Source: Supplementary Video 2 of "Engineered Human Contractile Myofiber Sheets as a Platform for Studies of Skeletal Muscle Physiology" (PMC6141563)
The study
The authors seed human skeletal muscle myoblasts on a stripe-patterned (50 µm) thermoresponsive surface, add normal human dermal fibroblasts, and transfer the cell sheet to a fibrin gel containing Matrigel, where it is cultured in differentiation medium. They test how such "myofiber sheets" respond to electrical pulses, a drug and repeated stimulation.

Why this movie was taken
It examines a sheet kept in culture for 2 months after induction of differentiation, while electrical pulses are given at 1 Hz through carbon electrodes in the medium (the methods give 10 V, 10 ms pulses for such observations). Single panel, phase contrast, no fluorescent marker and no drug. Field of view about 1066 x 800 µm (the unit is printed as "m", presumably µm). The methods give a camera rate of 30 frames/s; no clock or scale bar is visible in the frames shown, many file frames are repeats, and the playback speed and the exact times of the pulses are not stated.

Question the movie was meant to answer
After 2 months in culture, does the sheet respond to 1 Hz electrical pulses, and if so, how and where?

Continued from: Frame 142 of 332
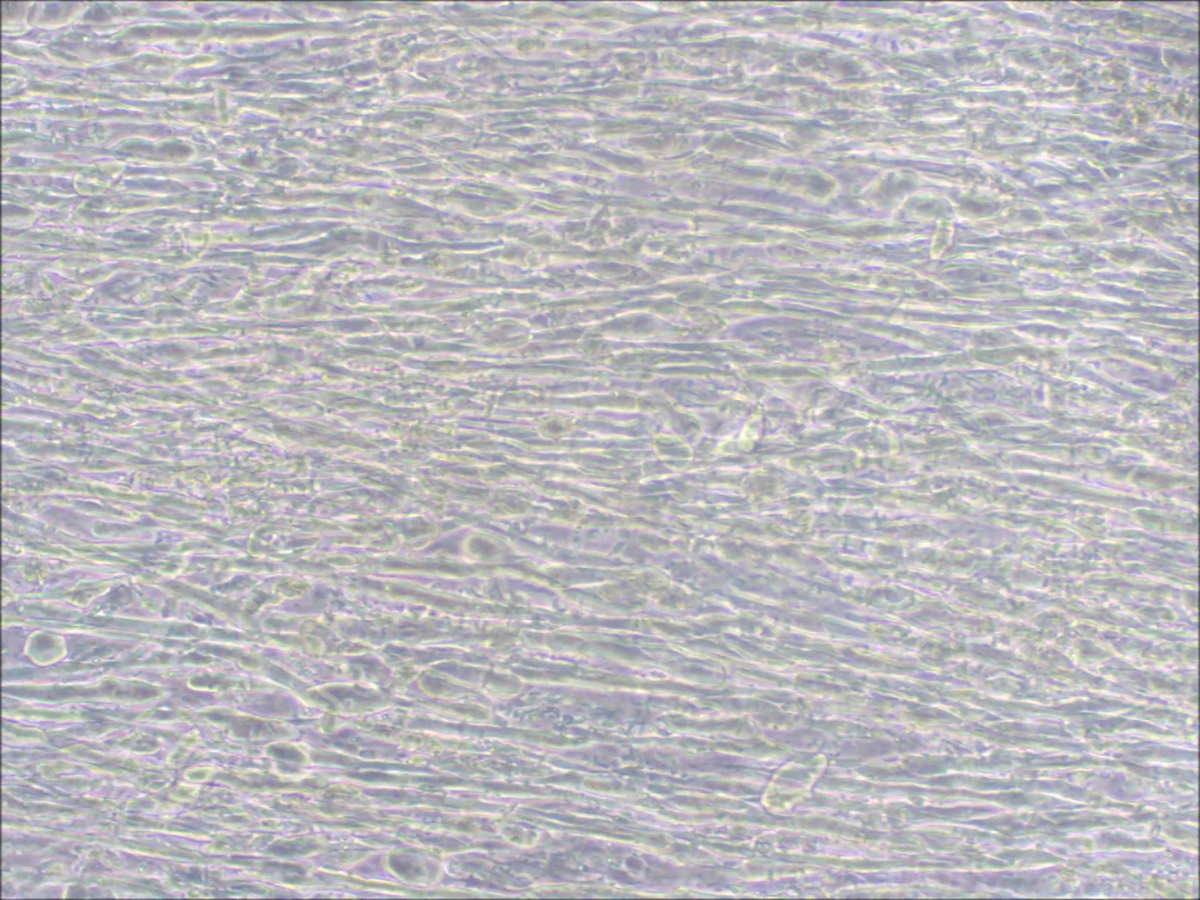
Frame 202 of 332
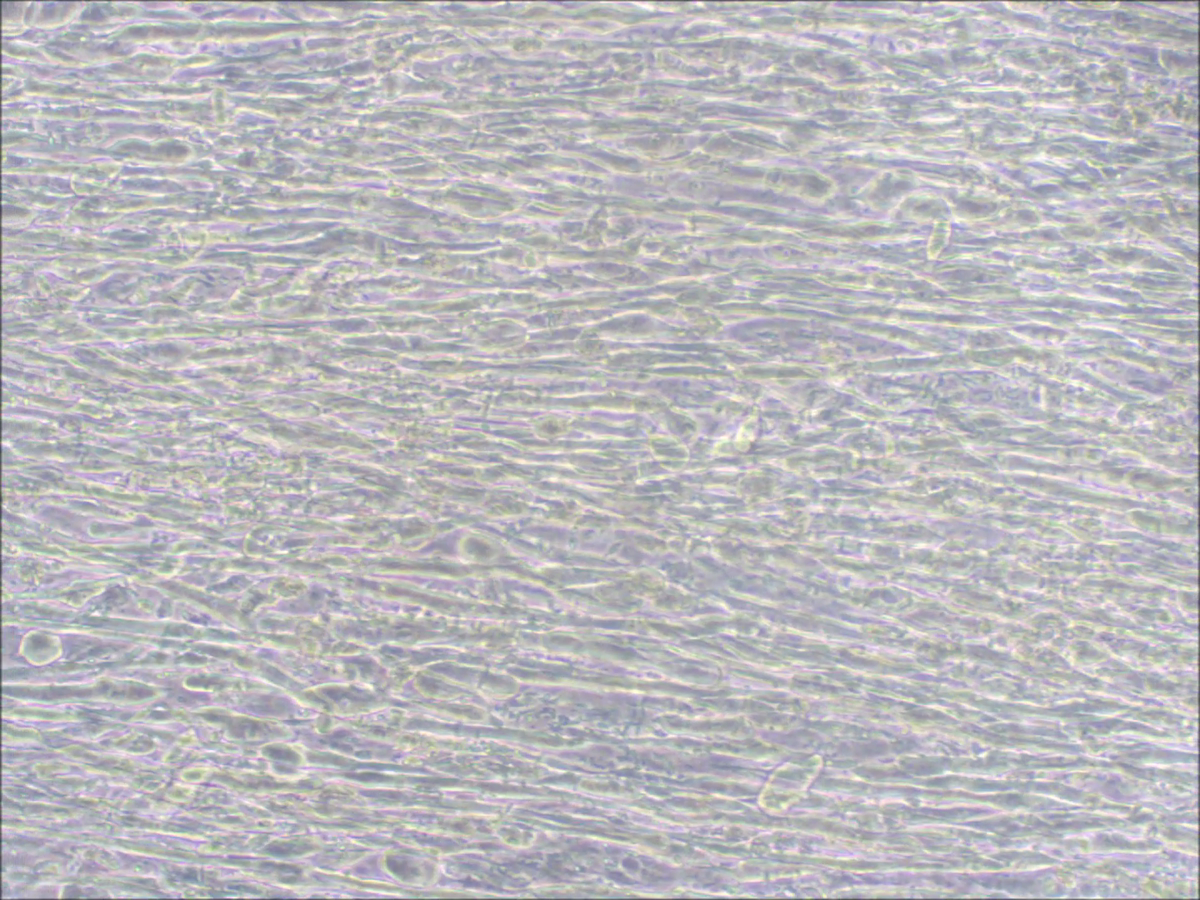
The sheet twitches twice more, with onsets near frames 160 and 190, one per pulse period and with rest between them, and it shows no further loss of response worth more than 1-2%. Landmark cells lie within about 5 µm of their places at frame 142, an offset that a small phase difference explains without lasting creep or detachment.

In the latest cycle, cells rest through frame 187, are pulled about 65 µm by 191, reach about 100 µm in the upper right near 194-195, and are already returning by 198. By 202 about 80% of the displacement is recovered. The peak is brief, which suggests that force falls soon after it as calcium is cleared, with gel recoil assisting.

The lower cells again travel farther, about 128 µm, while those at the upper left travel only about 80 µm. Along the fibers the field shortens by about 2% at the peak. Shortening is weakest near the center, about 1%, and stronger toward the side the pull heads for, roughly 3-6%. Active fibers are therefore probably present in this field, although an uneven pull transmitted from beyond it could contribute. Most of the motion is still transport, and phase contrast cannot identify which fibers drive it.

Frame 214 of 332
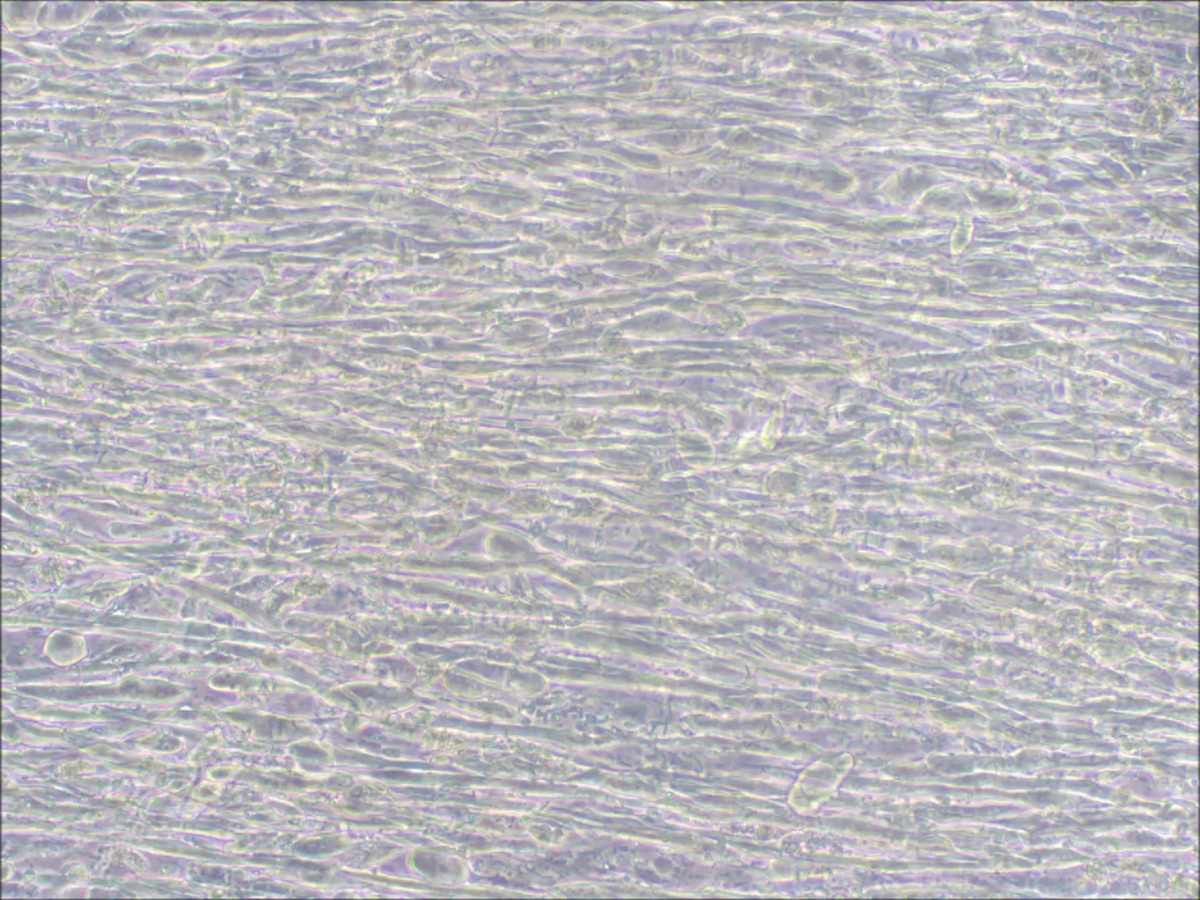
The sheet finishes relaxing from its last twitch, in a fast recoil followed by a slow settling. Landmark cells regain about 15-20 µm along the fiber axis by frame 204, then drift only another 4-8 µm in the same direction through frame 214, without a new pull. Measured from the peak near 194, most of the relaxation takes about 0.3 s if playback is 30 frames/s. The fast phase probably reflects falling calcium and cross-bridge detachment with elastic gel recoil. The slow tail may be viscous creep in gel and matrix, or a few cross-bridges still letting go.

From frame 202 to 214, the round refractile cell at lower left moves back about 21 µm, whereas the faceted body at lower right moves about 28 µm. The field as a whole re-lengthens by about 0.6% along the fibers, a small change but well above the scatter of the quiet tissue. It is the last part of the roughly 2% shortening reached at the peak, so fibers within this field had shortened, though most motion remains transport. The sheet again rests between twitches, with no sign of fusion.

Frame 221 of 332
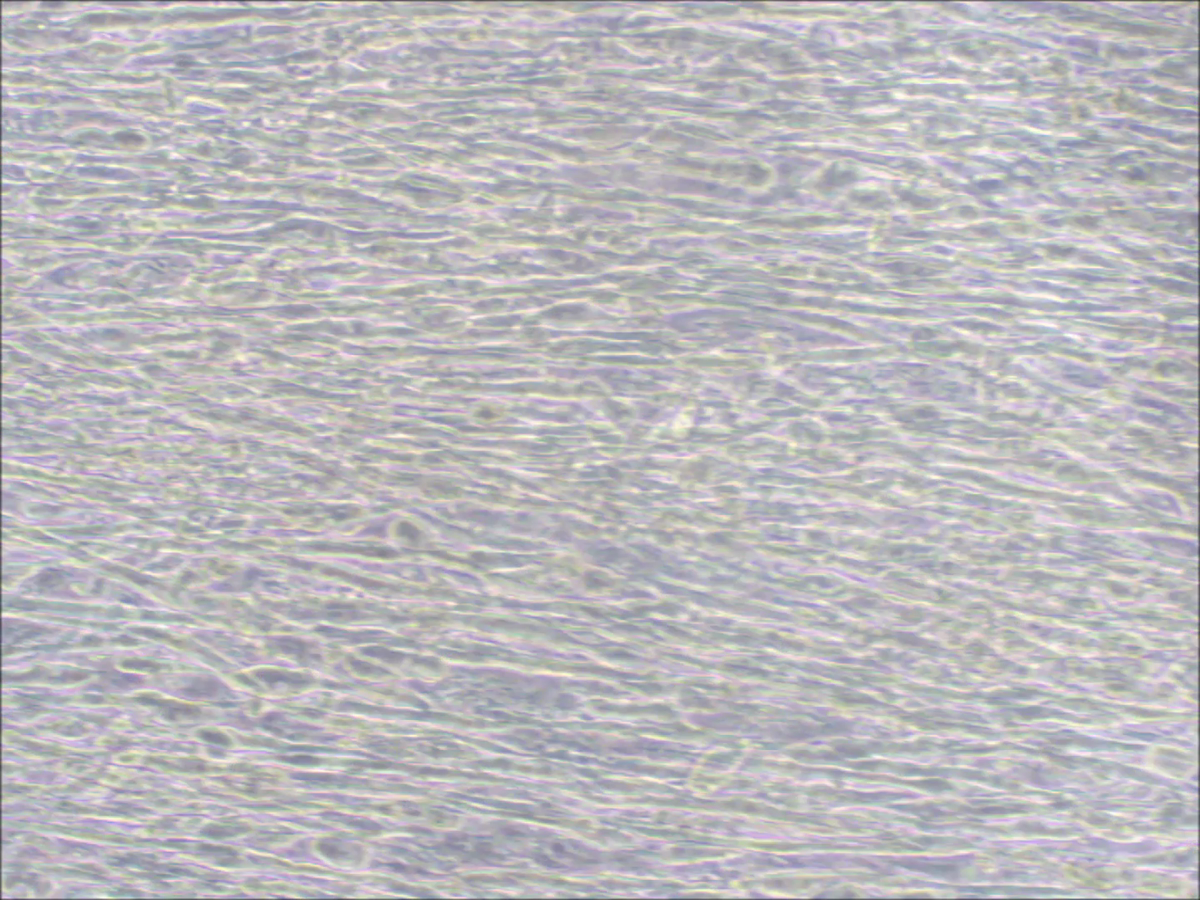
The sheet starts its next twitch abruptly, as one mechanically coupled tissue. Its cells rest through frame 220. By frame 221, cells in the upper right have been pulled about 70 µm along the fiber axis and the lower faceted body about 93 µm, with fine detail smeared as if still moving. The pull heads toward the round refractile cell's side, as in the earlier twitches, and carries that cell out of the field.

The similar displacement 30 frames earlier, at frame 191, again fits pulse-locked activation at 1 Hz. All regions leave rest within the same frame, so cross-bridge force probably rises steeply after near-synchronous calcium release. An intermediate video sample appears to be missing here, so the jump from frame 220 cannot be read as a velocity.

Cells farther from the leading side move more, which means about 1.5% shortening along the fibers within the field already at this point. The lower tissue also shifts about 15 µm closer to the upper, but its fibers slope slightly, so sliding along their own axis could explain this approach. Most motion remains transport, and because the field's own shortening accounts for so little of it, stronger or longer stretches of shortening muscle probably lie outside.

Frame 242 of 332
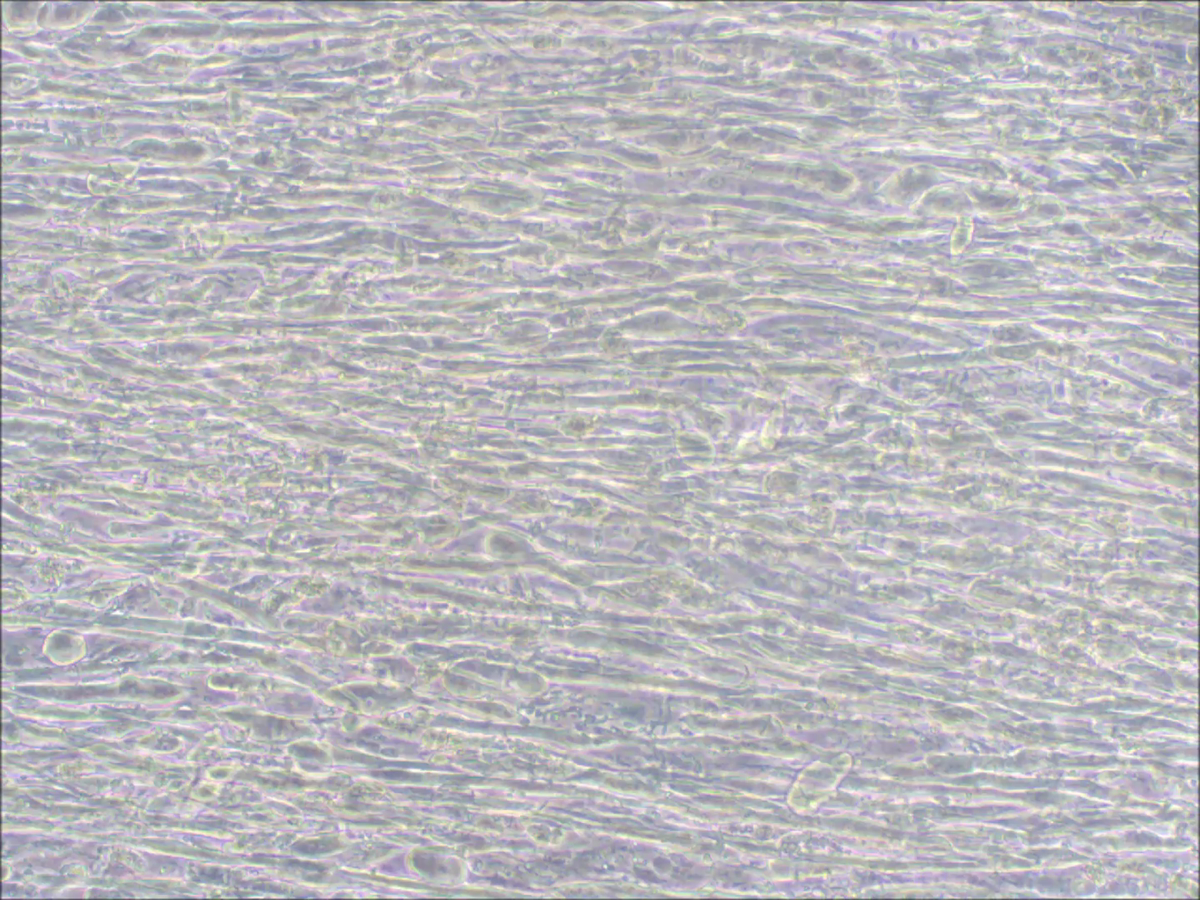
The sheet completes this twitch and relaxes again, so the force is brief and reversible. The peak comes near frame 224, with cells in the upper right about 98 µm and the lower faceted body about 127 µm from rest, 27-35 µm beyond frame 221 and within about 1% of the previous cycle's amplitude. The return has just begun at frame 225, is fastest between about 227 and 231, about 95% complete by 235, and nearly over by 239. The slow start probably reflects cross-bridges still resisting recoil as calcium is pumped back; once they detach, the stretched gel can restore the tissue quickly. The final few micrometres fit viscous settling.

The field's shortening along the fibers, about 1.9% at the peak, also reverses completely as the tissue recoils. That is expected of fibers re-lengthening after active contraction and would not come from rigid sliding alone.

The round refractile cell re-enters the field without lasting displacement. The lower tissue moves about 15 µm away from the upper as it recoils, as expected if it slides back along its sloping fibers. Most visible motion remains transport.

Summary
Aligned human myofibers, with fibroblasts among them on a soft gel, act as one mechanically coupled tissue. Each pulse should trigger calcium release and cross-bridge pulling; calcium reuptake and gel recoil then restore length. The sheet was still through frame 39. I first took this as possible weakness, but pulses had probably not begun. Ten twitches follow, starting near frames 40, 71, 101, 130, 160, 190, 221, 250, 280 and 310, on average 30 frames apart, or 1 s at 30 frames/s. In each, tissue is pulled along the fiber axis toward the round refractile cell's side, peaks about four frames after onset (80-90 µm at the upper left, 100-110 µm in the upper right, 125-140 µm at the lower faceted body), falls halfway in about 0.17 s and has lost 90% by about 0.3 s. It rests before the next twitch, apart from a small offset. Twitches never fuse. Amplitude slips by about 10% over the ten, mostly in the first three, and is then nearly steady to frame 332.

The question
Yes, the two-month sheet responds: ten regular twitches, separated by rest, follow a quiet baseline. Their spacing fits one twitch per 1 Hz pulse. Pulse times are not shown, but in the companion frequency movie twitches labelled 0.5, 1 and 2 Hz come about 60, 30 and 15 frames apart, so pulse locking is likely. Spontaneous rhythm is not strictly excluded here, although the quiet start and even spacing make it unlikely; in other human muscle constructs spontaneous contractions were rarely seen beyond two weeks (PMC4337710). In a companion movie of another sheet, 1 Hz twitches fade after ryanodine, which supports release from the sarcoplasmic reticulum in this preparation, though not directly here. As for where, all tracked regions start within the same frame and move together along the fibers, most in the lower part. Within the field the tissue shortens by about 2%, only some 20 µm across it, so most of the 100 µm motion is transport and must be supplied by shortening beyond the leading side. Which individual fibers contract cannot be determined.

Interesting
First, the resting tissue does not quite regain its prestimulus place. An offset of about 4-5 µm after the first twitch grows to 7-9 µm by about the fourth, then barely changes. It lies mostly across the fibers (about 6-8 µm) and only 2-6 µm along the pull, so residual muscle tension alone explains it poorly; slow gel recovery or a slight slip of the sheet is more likely. I am confident of the shift, not the cause. Stopping the pulses, with a myosin inhibitor, would test whether any tension remains.

Second, the lower tissue repeatedly travels about 30 µm farther than the upper right, and about 45-50 µm farther than the upper left. Uneven fiber force or anchorage is likely, and I am confident in the difference. Beads in the gel plus sarcomeric staining afterwards could map both.

Third, local shortening is small but real and uneven: weakest near the center (about 1%) and about 3-6% toward the leading side, with the same pattern in early and late twitches. Active fibers or softer anchorage could be denser there. Focus changes during the pull add some uncertainty to the regional values. Whole-sheet strain mapping with a genetically encoded calcium reporter in the myoblasts would locate the active fibers; confidence is moderate.

Fourth, the early fall in amplitude could be less calcium released per pulse or a gel that yields with the first stretches. Calcium imaging with a force readout would separate them.

